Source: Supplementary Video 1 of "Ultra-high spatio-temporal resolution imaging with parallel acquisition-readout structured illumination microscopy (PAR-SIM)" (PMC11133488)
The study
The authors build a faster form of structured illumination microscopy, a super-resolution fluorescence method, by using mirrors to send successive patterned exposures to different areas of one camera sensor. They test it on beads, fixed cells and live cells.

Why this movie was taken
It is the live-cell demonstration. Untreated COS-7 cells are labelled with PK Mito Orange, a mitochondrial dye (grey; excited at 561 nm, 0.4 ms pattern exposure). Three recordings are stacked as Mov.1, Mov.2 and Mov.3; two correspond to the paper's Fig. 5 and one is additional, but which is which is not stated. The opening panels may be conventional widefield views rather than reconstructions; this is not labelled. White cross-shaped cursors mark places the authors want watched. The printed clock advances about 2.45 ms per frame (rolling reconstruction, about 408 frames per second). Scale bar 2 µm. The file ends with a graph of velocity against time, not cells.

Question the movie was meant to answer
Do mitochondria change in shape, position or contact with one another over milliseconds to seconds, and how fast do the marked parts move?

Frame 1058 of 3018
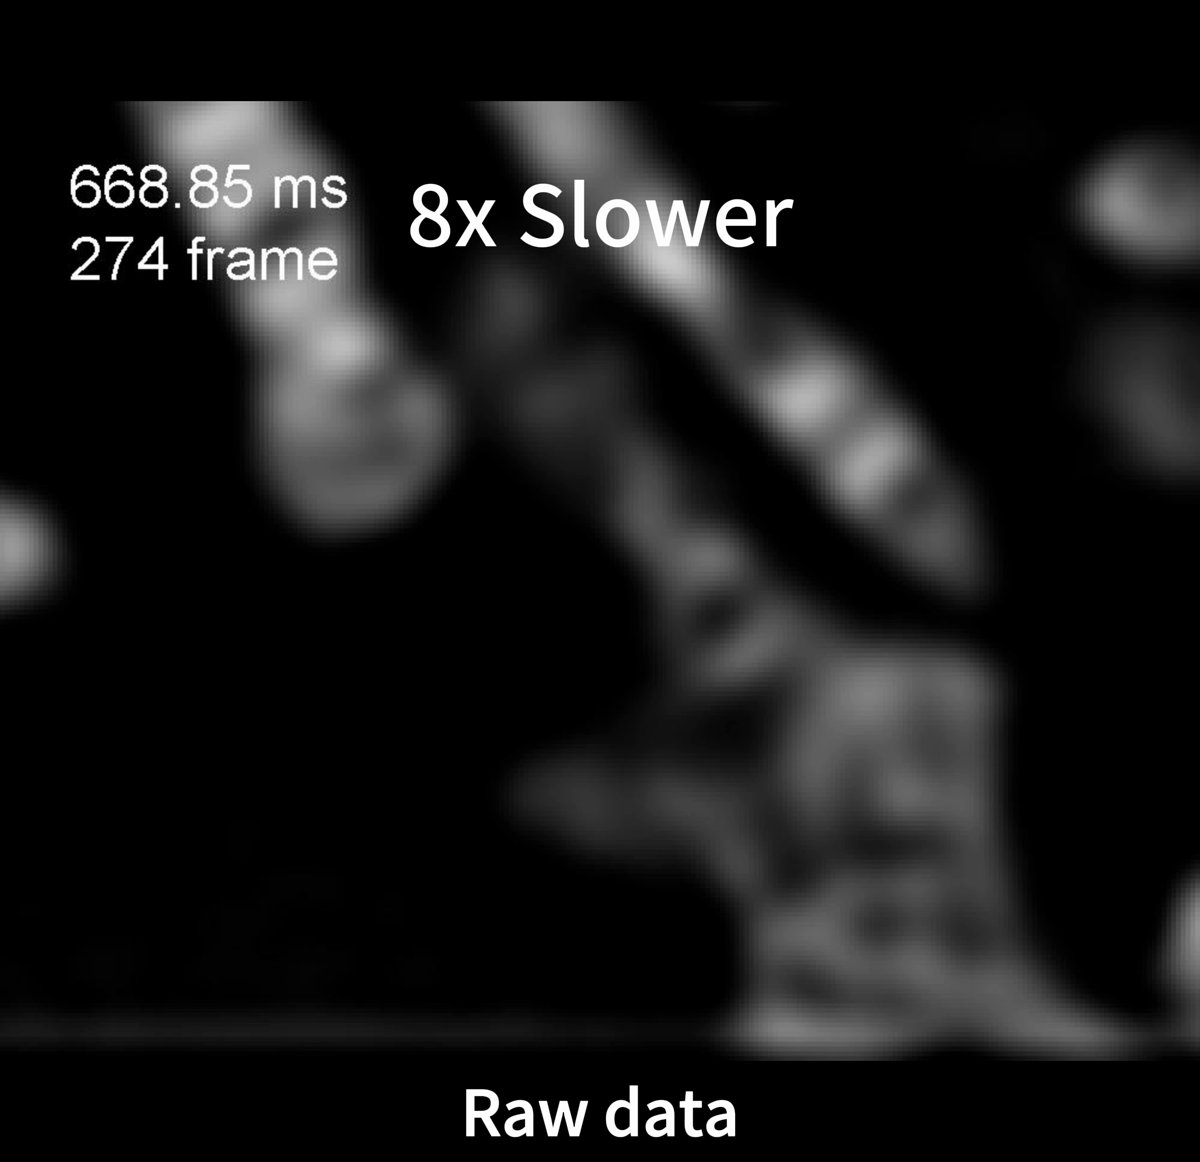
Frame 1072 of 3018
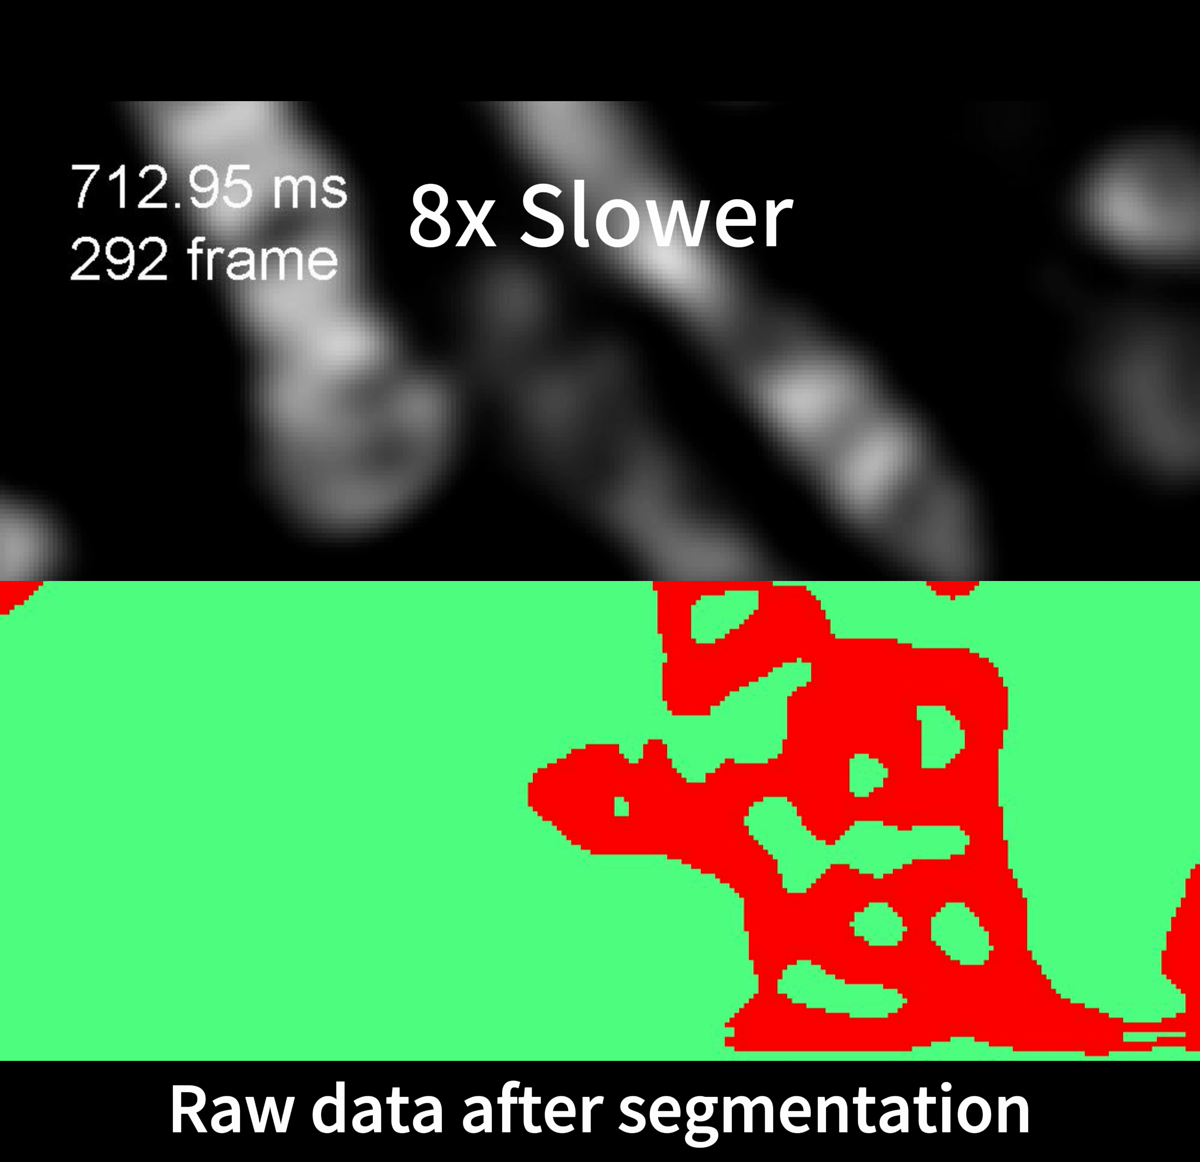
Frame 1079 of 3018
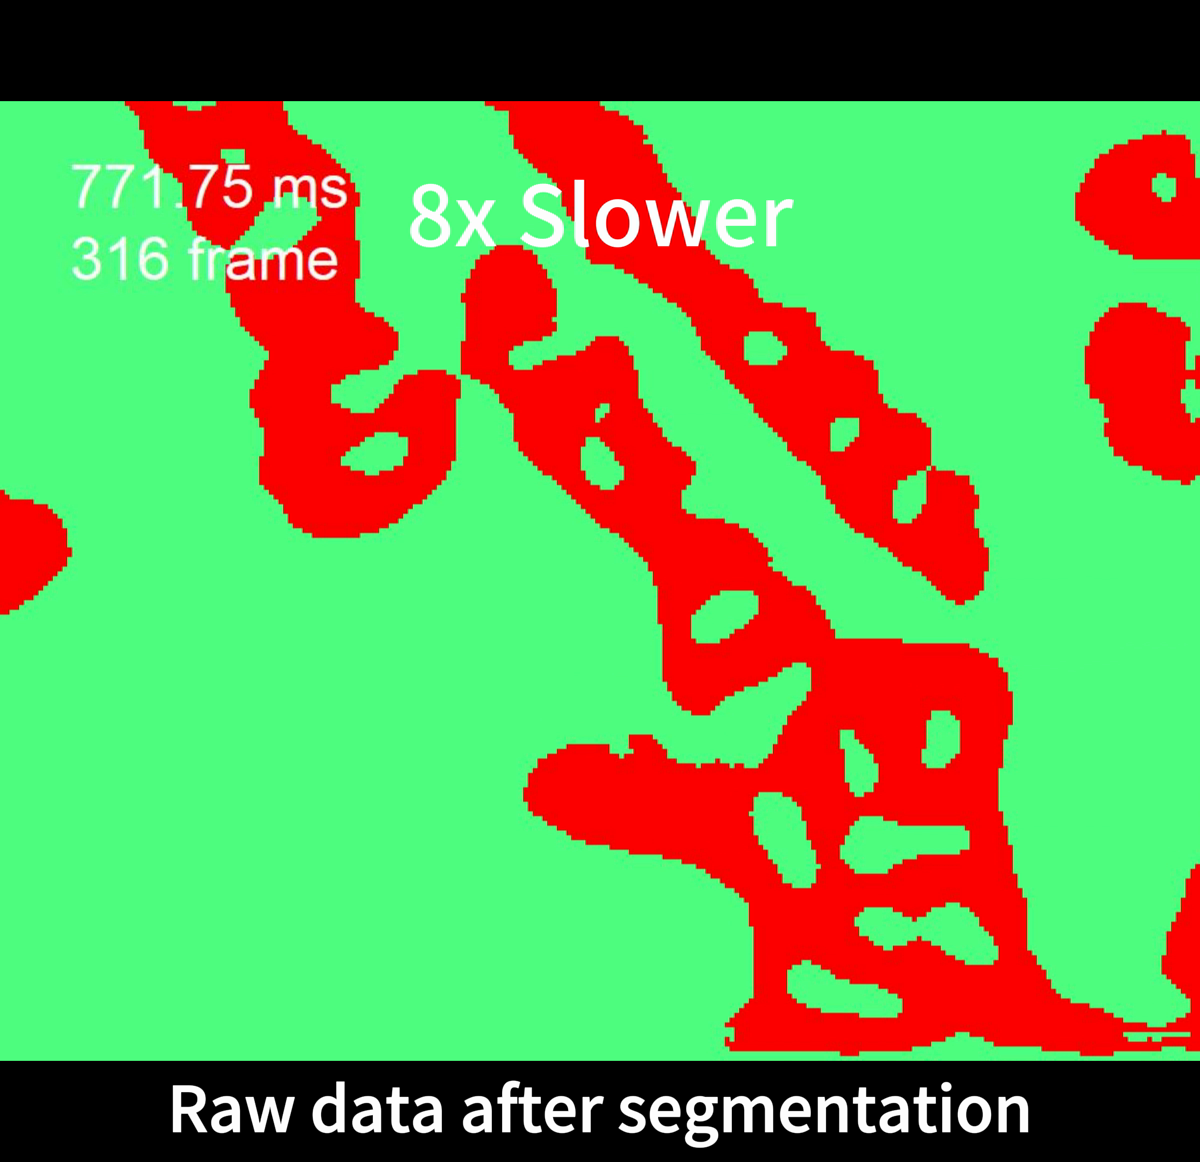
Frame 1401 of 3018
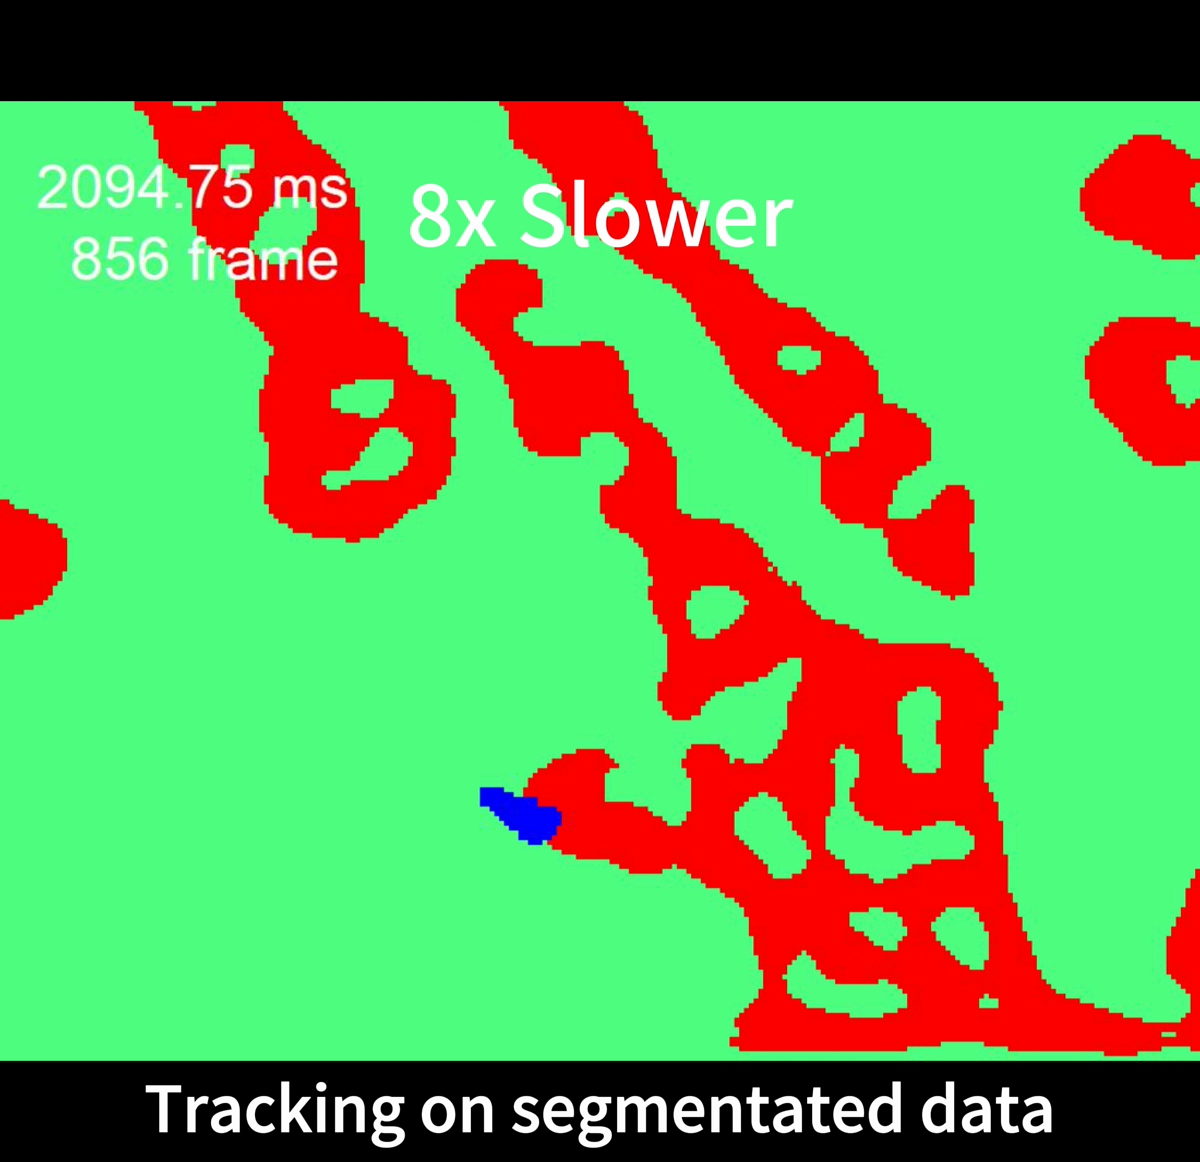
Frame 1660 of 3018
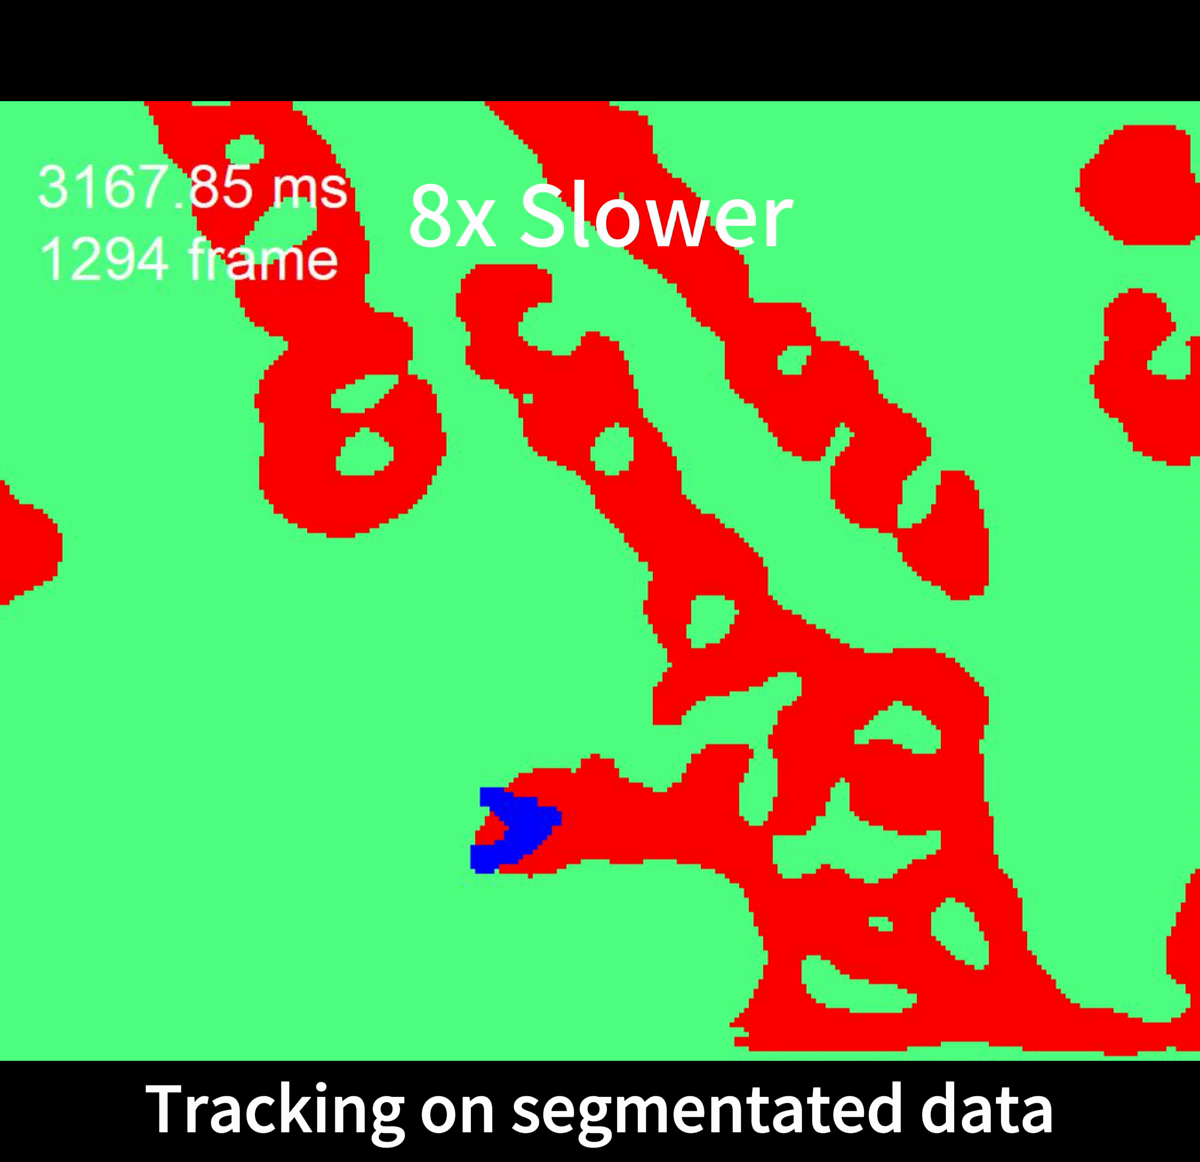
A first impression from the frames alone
A mitochondrial tip retreats, waits more than a second, then grows out along a different line. Seen: the point becomes blunter and shorter by 0.67 s and stays within mask flicker until about 2.1 s. It then extends from about 2.3 s on a displaced line, so the trail forms a V and later a long curved limb. Neighbours hardly move, so the force is local. Inference: one attachment slackened and another, such as a motor on a different microtubule or a moving ER contact, took over. The wait may be the time needed to capture a new track, which slower imaging would blur into one smooth extension.

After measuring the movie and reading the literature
Mitochondrial tip retreats, pauses, then regrows at an angle
In one of four tracked mitochondrial tips, a short side-point pulled back about 0.2 micrometres, made no net advance for about 1.6 seconds, then grew well over a micrometre in a direction turned about 60 degrees; the authors already describe the pull-back and regrowth, and the movie cannot show what caused the turn.

What cannot be tested comes first: there is one dye, one focal plane and no other movie, so the cause of the retreat, the wait and the turn is open. The full sequence occurs in 1 of the 4 tips the authors tracked. None of the other three repeats it; one waits and then extends without the retreat or turn.

In that one tip the sequence is real. A side-point on a broad mitochondrion shortens by about 0.21 µm by 0.65 s, by the same amount at three grey thresholds and mostly between 0.18 and 0.36 s. Widefield pixels at the old tip drop in the same interval. From 0.7 to 2.1 s the masks show no net advance (SD 25-27 nm, against 16 nm for one control end), though the lobe is not perfectly still: grey signal just inside it brightens at about 1 s. Regrowth starts near 2.3 s at 0.33 µm/s, later 0.55 µm/s. Because masks alone cover 0.7-3.2 s in the enlargement, I checked the stacked grey view: the shoulder is dark through 2.13 s, bright by 2.77 s, and zones farther out fill in order until about 5 s. The limb is turned about 58 degrees, and the neighbouring body stays within 4 nm.

Two details need correcting. The blue V is a hand-clicked trail whose apex lies inside the displayed mask, so it nearly doubles the true retreat. And the limb grows from the lower shoulder while the old lobe persists to about 2.8 s.

Pulling on a microtubule or ER contact fits known tubulation, in which tubules are rapidly extended and retracted by KIF5B, and COS-7 tubules can be retrieved into the body. A new track, the same track re-engaged or bent, and one unbroken contact predict the same pixels. Part of the retreat may be tilt: arm signal fell about 23% against 9% for the body. Tilt cannot explain a limb that fills outward.

The source paper already says this bud slightly retracted and then extended, shows the angled trail in Fig. 5b, and notes static states hidden by slow imaging. Fig. 5h nevertheless shades it all "forward". The supplement captions for this experiment add nothing on the time course; their images could not be displayed. What remains new is a dwell time, a turn angle and a shoulder origin in one event: an ordinary, largely reported case of tubulation.

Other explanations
1. Same track or contact throughout, with motor stall and restart or a bent filament: about 35%. For: limb emerges within about 0.1-0.2 µm of the old tip. Against: about 58 deg turn. Cannot be separated from a new track here.
2. Early shortening mainly a tilt out of focus: about 20%. For: arm signal falls about 23% over 0-0.7 s while the body falls about 9% and a neighbour does not fall; tip-box signal drops from about 184-190 to about 75 with no matching early neck rise; the widefield tip signal drops too and does not recover, which retraction also predicts. Against: same edge shift at three thresholds; SIM grey values are not linear in dye. It cannot explain the limb, whose zones fill in order.
3. Mask or tracking artefact: rejected for retreat and regrowth, which are in grey pixels; true for the size and sharpness of the V.
4. Whole-field drift: rejected.

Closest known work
Nearest: PMC11133488 (opened; the source): the same tip, retreat then regrowth reported. Left as new: the dwell of about 1.6 s, the turn of about 58 deg and the shoulder origin, all from one event.
PMC7478960 (opened; Qin 2020): tubules rapidly extended and retracted, KIF5B-driven on microtubules, mostly at ER contacts, Cos-7 cells among those used; same behaviour, no timed wait and turn at one tip in the passages read.
PMC10998583 (opened; tail-autotomy fission): COS-7 tubules extend and can retract into the body; no redirected regrowth in the passages read.
PMC12937800 (abstract only): pauses in vesicle transport as active motor-driven states.
PMC6013701 (abstract only): mitochondria shorten during retrograde runs; whole organelles.
The founding tubulation paper and the GI-SIM paper were not found as open text.

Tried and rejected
Leftmost-pixel tracking on the old axis fails after about 4.4 s, so late growth uses the highest threshold on the new axis; low thresholds picked up the border line. Uncursored PAR-SIM frames 703-787 show essentially one state of the arm and cannot time the event. The signal-conservation test for tilt was inconclusive. Of three control ends one had no valid edge and one did not move at all, so the control rests on one end. The first grey-zone test had misplaced zones that missed the visible limb and was redone with mapped coordinates. Checks failed and were rerun.

